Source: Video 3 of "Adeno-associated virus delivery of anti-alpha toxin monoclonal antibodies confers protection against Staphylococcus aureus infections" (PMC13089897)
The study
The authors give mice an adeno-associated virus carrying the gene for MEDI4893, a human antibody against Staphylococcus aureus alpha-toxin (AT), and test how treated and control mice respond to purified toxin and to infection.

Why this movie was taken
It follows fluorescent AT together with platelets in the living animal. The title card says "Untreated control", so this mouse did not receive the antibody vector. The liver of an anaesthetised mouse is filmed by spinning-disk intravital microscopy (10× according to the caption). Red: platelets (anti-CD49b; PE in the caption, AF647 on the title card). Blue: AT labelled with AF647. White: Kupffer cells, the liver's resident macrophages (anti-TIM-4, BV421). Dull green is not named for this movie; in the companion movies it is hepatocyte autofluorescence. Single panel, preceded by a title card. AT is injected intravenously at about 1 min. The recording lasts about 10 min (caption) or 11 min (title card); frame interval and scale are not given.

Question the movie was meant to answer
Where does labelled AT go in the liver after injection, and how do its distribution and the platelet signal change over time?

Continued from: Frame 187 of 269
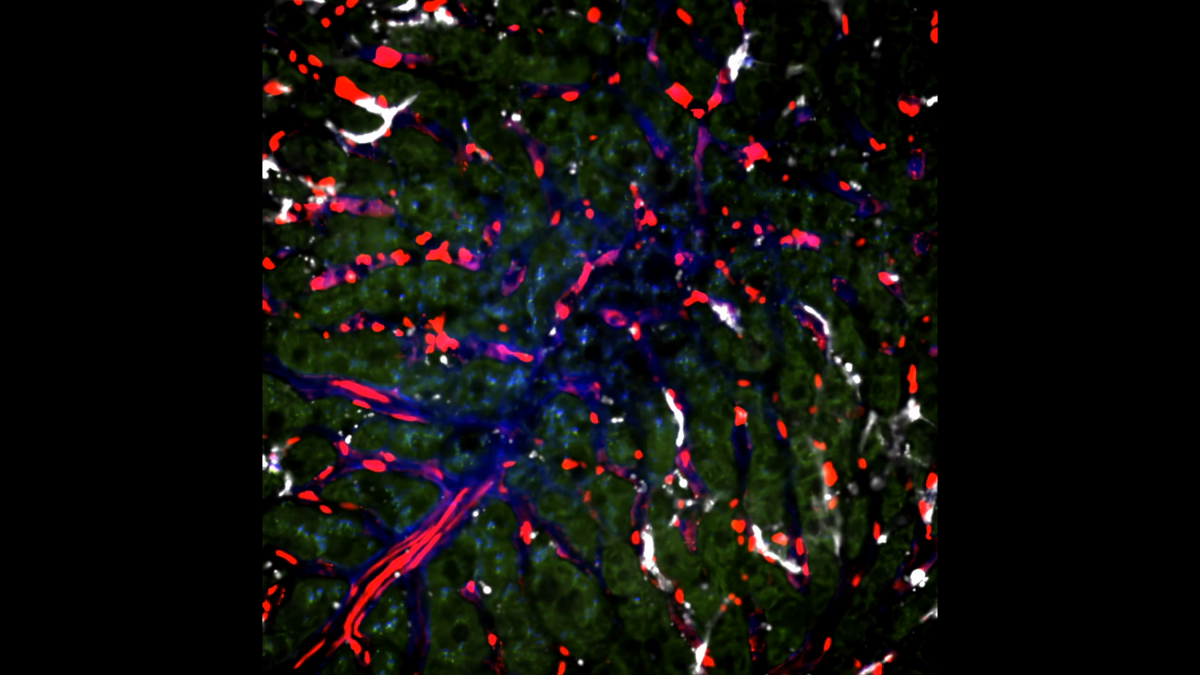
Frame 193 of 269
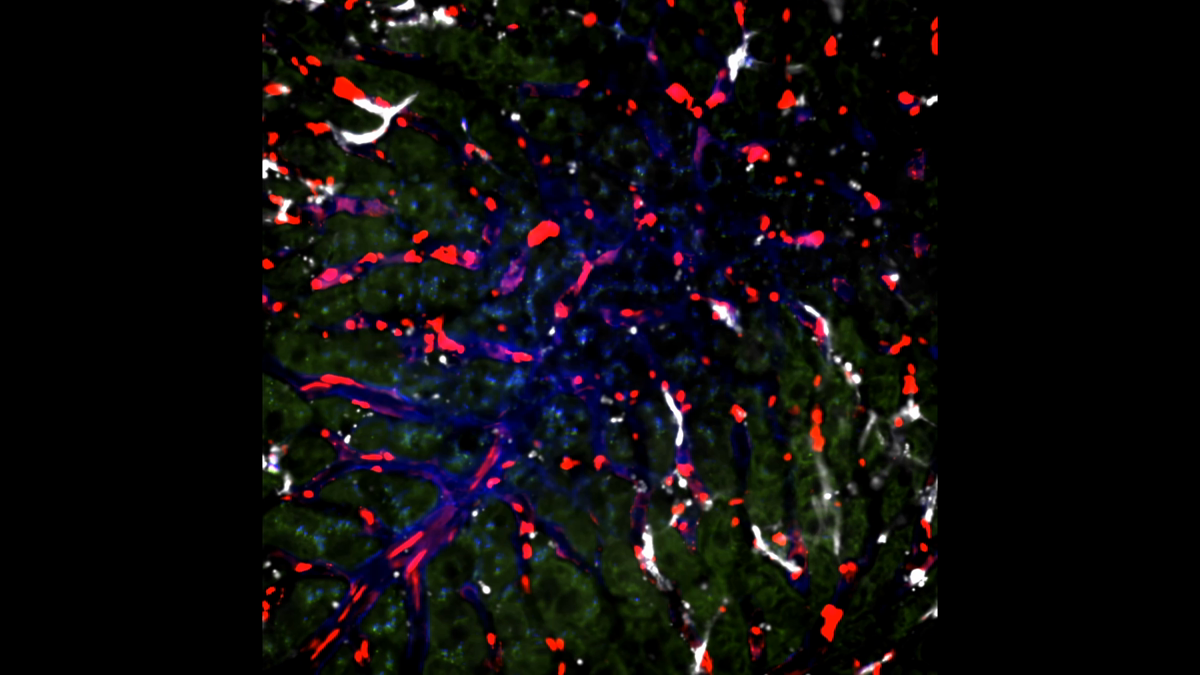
Platelets now travel as a mix of singles and large compact clumps, while the lodged masses hold their places. In the one new acquired image, the long CD49b-positive streams in the wide vessel have broken into short separate streaks, so that surge was mobile and flow there probably continues. Bodies several platelets across appear above the centre and in a distant sinusoid, while another near the branched Kupffer cell disappears. These are probably circulating aggregates, though whether the new ones will stay is unknown.

The body at that Kupffer cell's tip persists, further supporting capture, as do the curved column and the toxin-positive diffuse segments. Platelets in the beaded row have drawn into larger clumps, suggesting local growth or merging.

In the wide vessel, diffuse toxin and CD49b signal now fill more of the core, so the earlier toxin rim depended partly on blood content and is weaker evidence for endothelial coating. Kupffer cells keep their shape without clear toxin build-up. Hepatocyte autofluorescence dims regionally, so a focus shift may hide some toxin loss or retention.

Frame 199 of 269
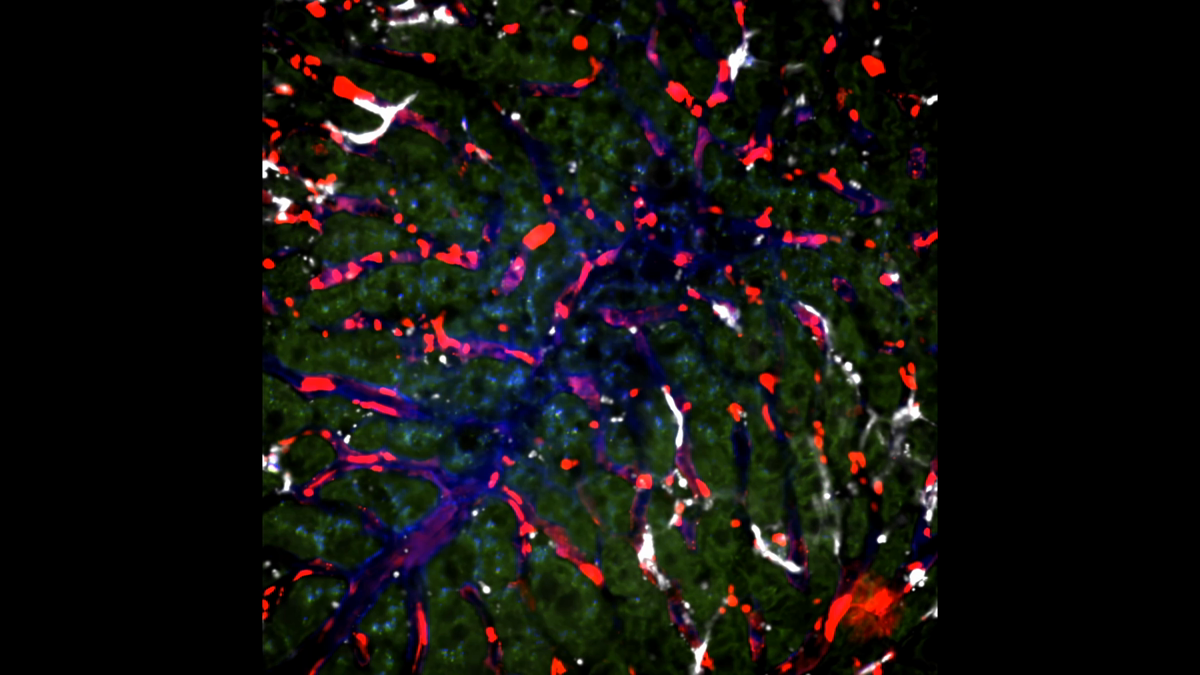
Platelet accumulation has become locally much larger. At the field's edge, where a compact CD49b-positive body lay in a distant sinusoid, a longer body now occupies the vessel beside a broad, ragged platelet cloud that spreads beyond the width of a sinusoid. It appears in the single new acquired image. It could be an aggregate growing in a deeper vessel and seen out of focus, or platelets leaking through damaged endothelium; one image cannot separate these. It carries little toxin signal, so dense toxin coating is not needed for platelets to gather there.

The large body above the centre stays, now favouring lodging, as does the one at the branched Kupffer cell's tip. More sinusoids contain diffuse CD49b- and toxin-positive columns, consistent with spreading retention, although hepatocyte autofluorescence has recovered, so a focus shift may expose some of them.

The wide vessel loses its distinct streaks but keeps diffuse toxin and CD49b signal, so platelet traffic there remains changeable. Kupffer cells keep their shape without clear toxin build-up.

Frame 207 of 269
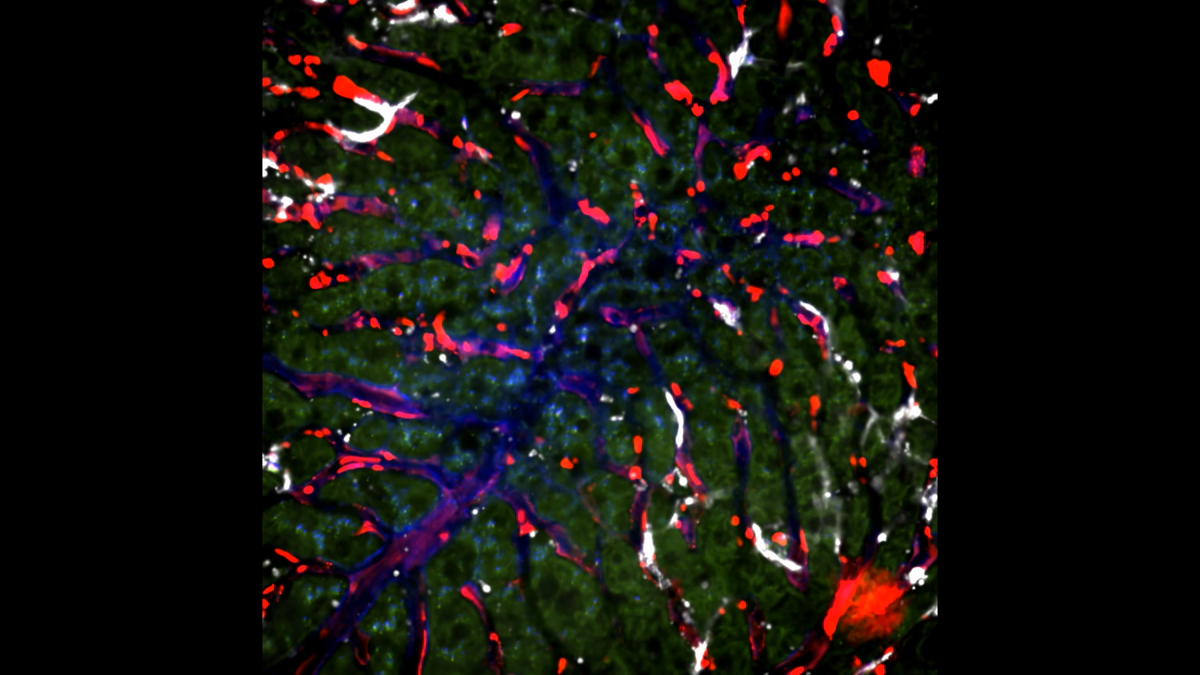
Platelets are consolidating at one large focus while flow still sweeps clumps out of other sinusoids. In the single new acquired image, the ragged CD49b-positive cloud at the field's edge stays in place, becomes denser and brighter, and its adjoining column thickens and lengthens. Persistence makes a passing clump unlikely and favours a growing aggregate, still poor in detectable toxin. An out-of-focus deeper vessel and leakage through damaged endothelium both remain possible.

The large body above the centre has left its position, so my earlier reading that it was lodging was wrong. Whether it moved on, broke up or fed the platelets now nearby cannot be told. Several tributaries also lose bright streaks but keep diffuse toxin and CD49b signal.

The body at the branched Kupffer cell's tip and the curved column persist. Platelets also flank the hooked Kupffer cell beside one that stayed in its bend, consistent with local adhesion. Toxin haze thins near the upper centre as hepatocyte detail sharpens there, so a focus shift may explain that loss. Kupffer cells show no clear toxin build-up.

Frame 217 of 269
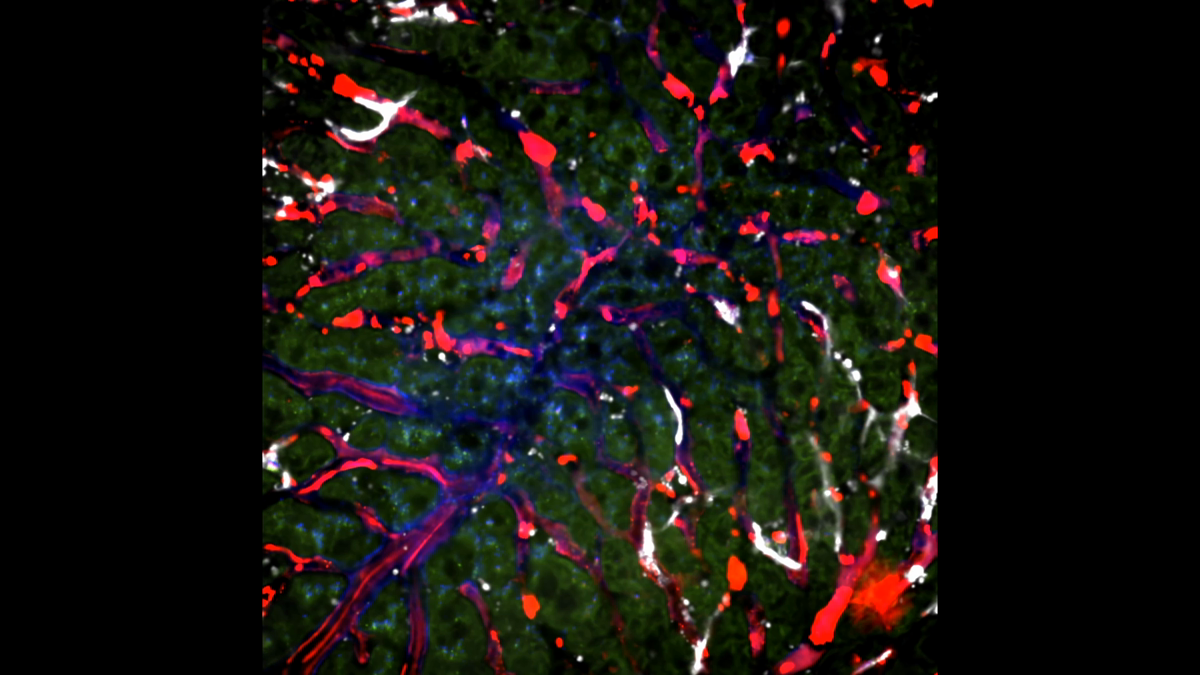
Platelet clumps now reach several platelet widths and move through sinusoids that still conduct blood, while some lodge. Of the new compact CD49b-positive bodies, three in separate sinusoids hold their places through both new images, favouring arrest. The largest, in the channel above the centre, appear at different positions in the two images, so they are probably mobile. A long column beside a speckled Kupffer cell also appears and clears, and the wide vessel and its tributaries refill with parallel streaks, consistent with continuing flow.

At the edge focus, the ragged cloud keeps nearly the same extent: its core brightens in the first new image and returns to its earlier brightness in the second, so growth has levelled off. Accumulation shifts to the adjoining vessel, which thickens and fills diffusely into its upper branch, with its brightest mass further along.

The body at the branched Kupffer cell's tip and the curved column persist. Residual toxin still marks central lumens but has nearly gone from outer ones. The edge cloud remains toxin-poor, and Kupffer cells show no clear build-up.

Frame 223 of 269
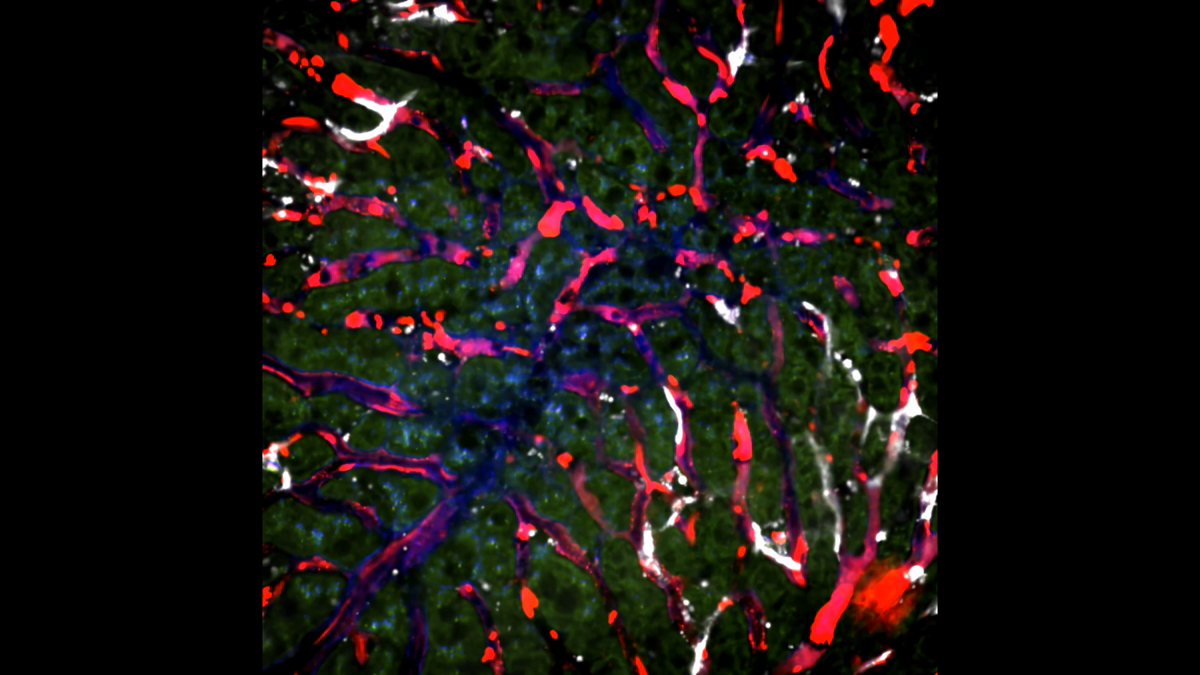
Platelet masses keep turning over: new clumps fill some sinusoids while others clear, so obstruction still looks patchy and partly reversible. In the single new acquired image, the large CD49b-positive body in the channel above the centre has gone and two long bodies occupy branches nearby; it may have moved or split, but its path was not captured. A compact body near the hooked Kupffer cell has also gone, whereas one in the neighbouring sinusoid remains and has lengthened, so my earlier reading of arrest fits only some bodies and may describe temporary stops.

The curved column persists, and the sinusoid joining it now carries more continuous CD49b signal, consistent with retention extending or with a passing stream. Dark gaps in another diffuse column are probably unlabelled blood cells.

The wide vessel loses most of its streaks but keeps toxin, which suggests that platelet delivery is intermittent. The edge cloud and its column barely change in extent, favouring a stable focus; the cloud stays toxin-poor, while the column has gained a modest toxin-channel signal. Kupffer cells hold their shape without clear toxin build-up, and the body at the branched one's tip stays.

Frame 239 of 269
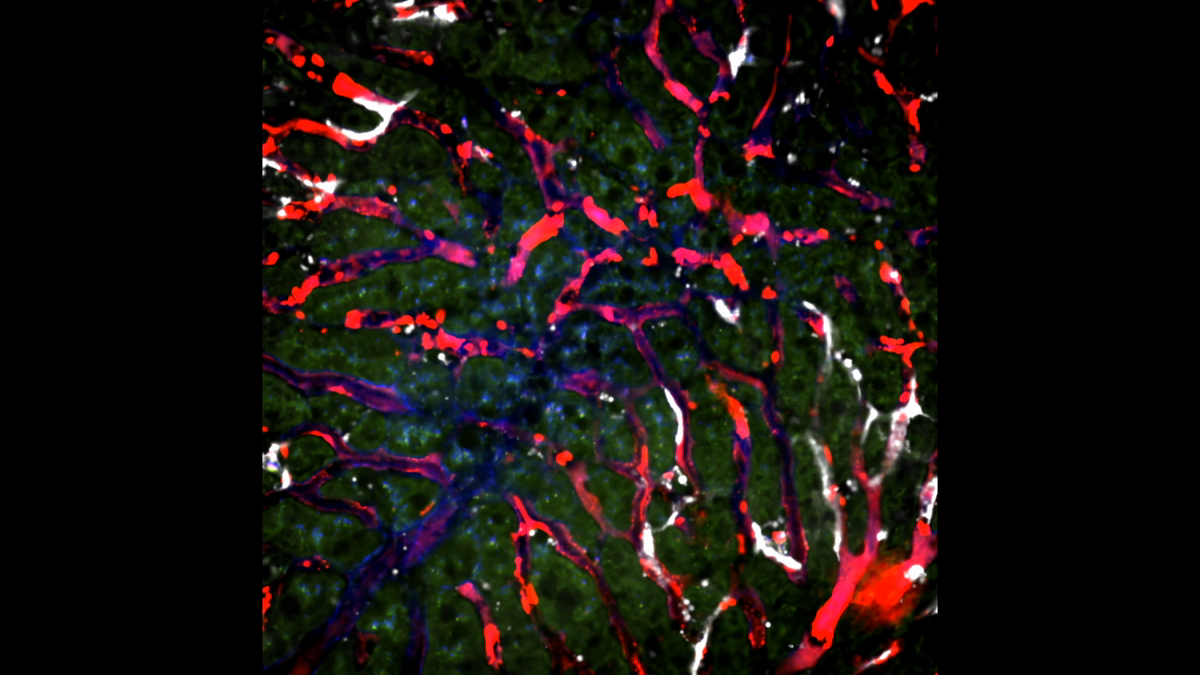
Platelet masses keep lodging, reshaping and opening up, so retention is shifting between sinusoids rather than closing the network as a whole. In the channel above the centre, one of the two long CD49b-positive bodies extends along its branch and fills it through both new images, probably an arrested clump gaining platelets. Nearby, another compact body appears and holds its place, and platelet signal gathers at a branch point.

Other masses clear. Bright clumps crowd one neighbouring sinusoid in the first new image and are gone in the second, leaving toxin-positive plasma or lumen. The plug-like patch beside the original platelet cluster also breaks into separate platelets around a toxin-filled lumen, and the beaded-row sinusoid likewise loses its bright clumps, so even long-retained material can loosen.

A continuous CD49b-positive column now runs under the branched Kupffer cell, either a stream or new filling, while the body at that cell's tip stays. The edge cloud persists as its adjoining column fills more evenly. The wide vessel loses its streaks but keeps residual toxin, and Kupffer cells show no clear toxin build-up.

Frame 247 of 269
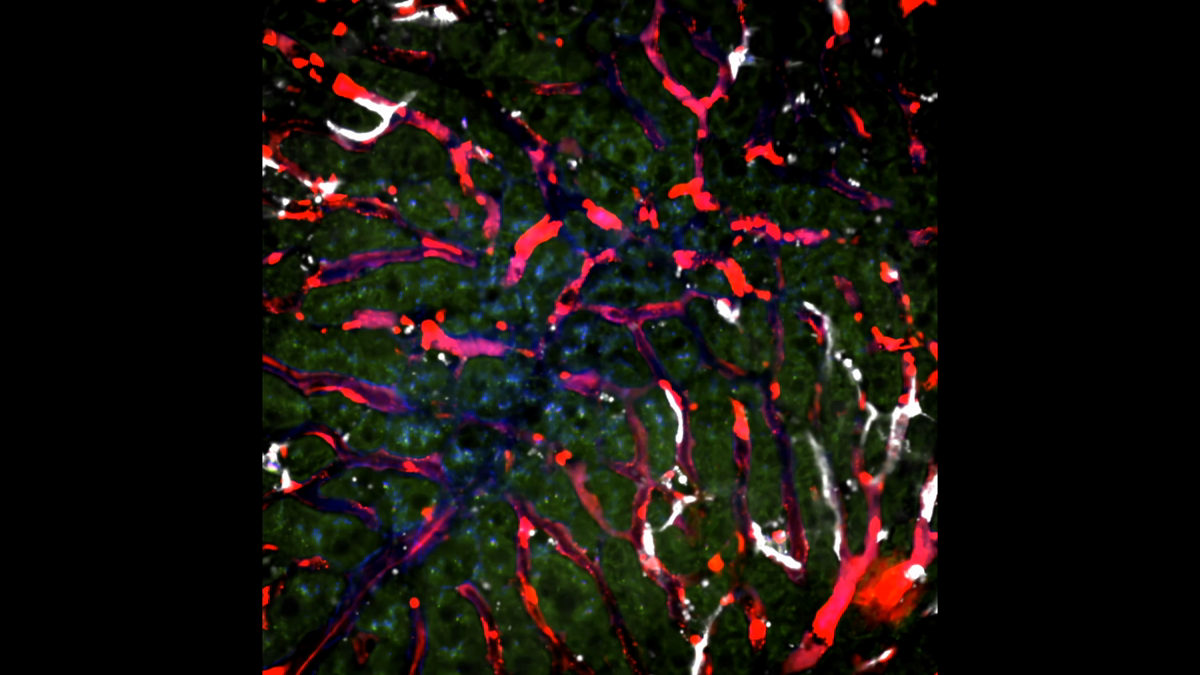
Platelets are plugging some sinusoids again while delivery continues through others, so local obstruction can reverse and then return. The plug-like patch beside the original platelet cluster, which had opened around a toxin-positive lumen, refills in the first new image with a compact CD49b-positive clump and a diffuse tail that is also toxin-positive; both persist and become more even in the second. Its loosening was therefore a brief remodelling. Its toxin signal rises as it refills although little free toxin is left in outer sinusoids, so the toxin probably came bound to platelets or was already held on that vessel's wall, rather than in freshly trapped plasma. The sinusoid on the other side of the cluster gains a similar persistent mass.

The column under the branched Kupffer cell clears at once, so it was a stream, but the sinusoid beyond that cell fills stepwise, consistent with accumulation. The body at its tip and the long arrested body above the centre hold.

The wide vessel regains platelet streaks, supporting intermittent flow. The edge focus persists, its cloud still toxin-poor but its column moderately toxin-positive. Residual toxin still outlines central lumens, and Kupffer cells show no clear toxin build-up.

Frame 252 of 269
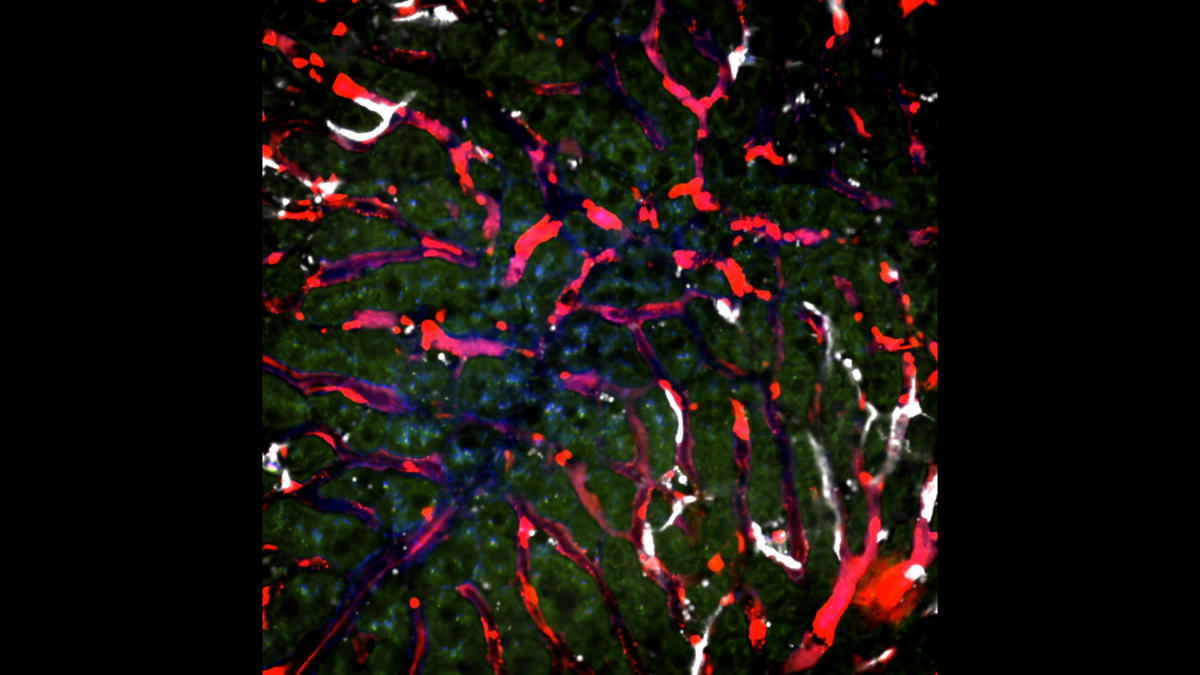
The system shows no new change here: every platelet, Kupffer cell and toxin-positive lumen keeps the same position and form, because this is one acquired image repeated. The stillness is not evidence that flow has stopped or that the remaining platelets have arrested.

The held image does show how a plugged sinusoid is organised. In the refilled plug-like patch and in the long body above the centre, a compact CD49b-rich end with relatively little toxin grades into a more diffuse, toxin-positive tail. Faint cross-bands in the patch's tail are probably stacked red cells, which favours loose platelets and slow blood held beside a denser platelet clump, rather than a uniform, toxin-coated plug. Because little free toxin remains in outer sinusoids, the tail's toxin is more likely bound to loose platelets or the vessel wall than dissolved in plasma, though plasma trapped early could contribute. A dark gap about the size of a cell in a nearby column is probably an unlabelled blood cell caught among platelets.

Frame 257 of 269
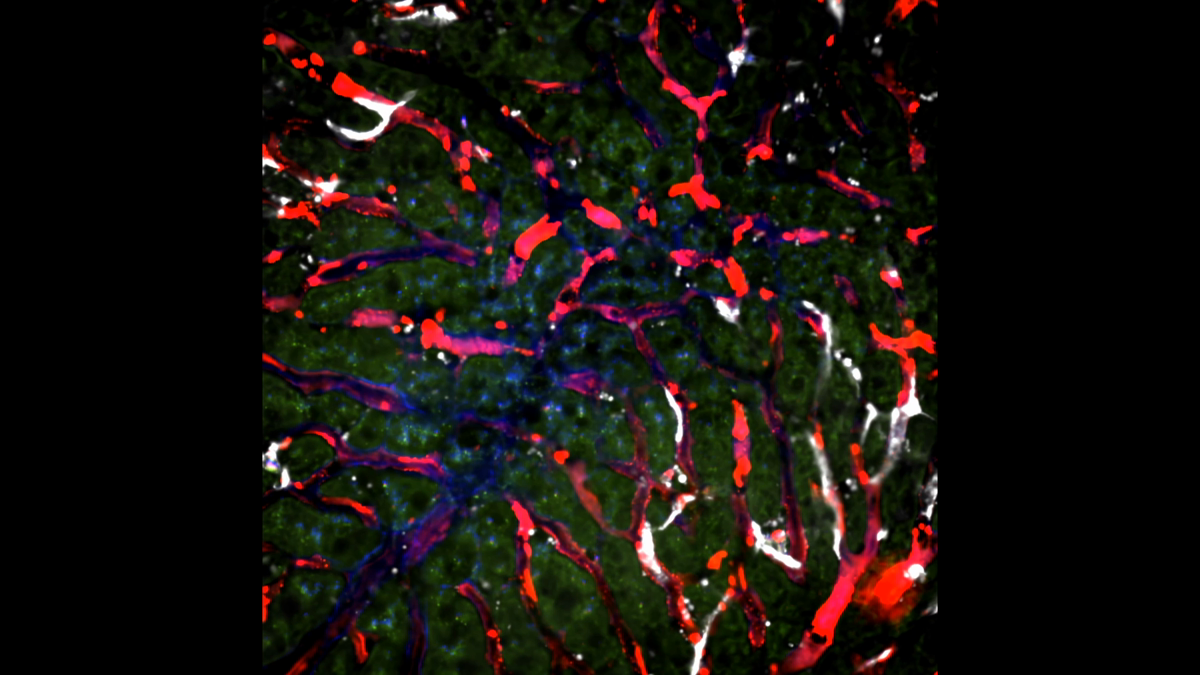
Platelet plugs are compacting and splitting where they sit, while looser platelets are still carried away. In the single new acquired image, the sinusoid beside the other hooked Kupffer cell, which held one compact CD49b-positive clump, now holds two, with a diffuse toxin-positive stretch between them. This probably traps plasma and loose platelets between dense clumps, either because a second aggregate arrived or because platelets already there gathered. The long body above the centre draws into a denser mass, with a narrow gap from its toxin-positive tail. Cross-bands in the refilled patch's tail are clearer, supporting stacked red cells in near-stopped blood.

Beyond the branched Kupffer cell, the column breaks into separate clumps, so the accumulation I inferred there was at least partly reversible; the body at that cell's tip stays. The wide vessel again loses its long streaks but keeps toxin. At the edge focus the cloud and main column persist while the upper branch partly empties, and a larger branched mass fills a sinusoid farther up that side. Kupffer cells show no clear toxin build-up.

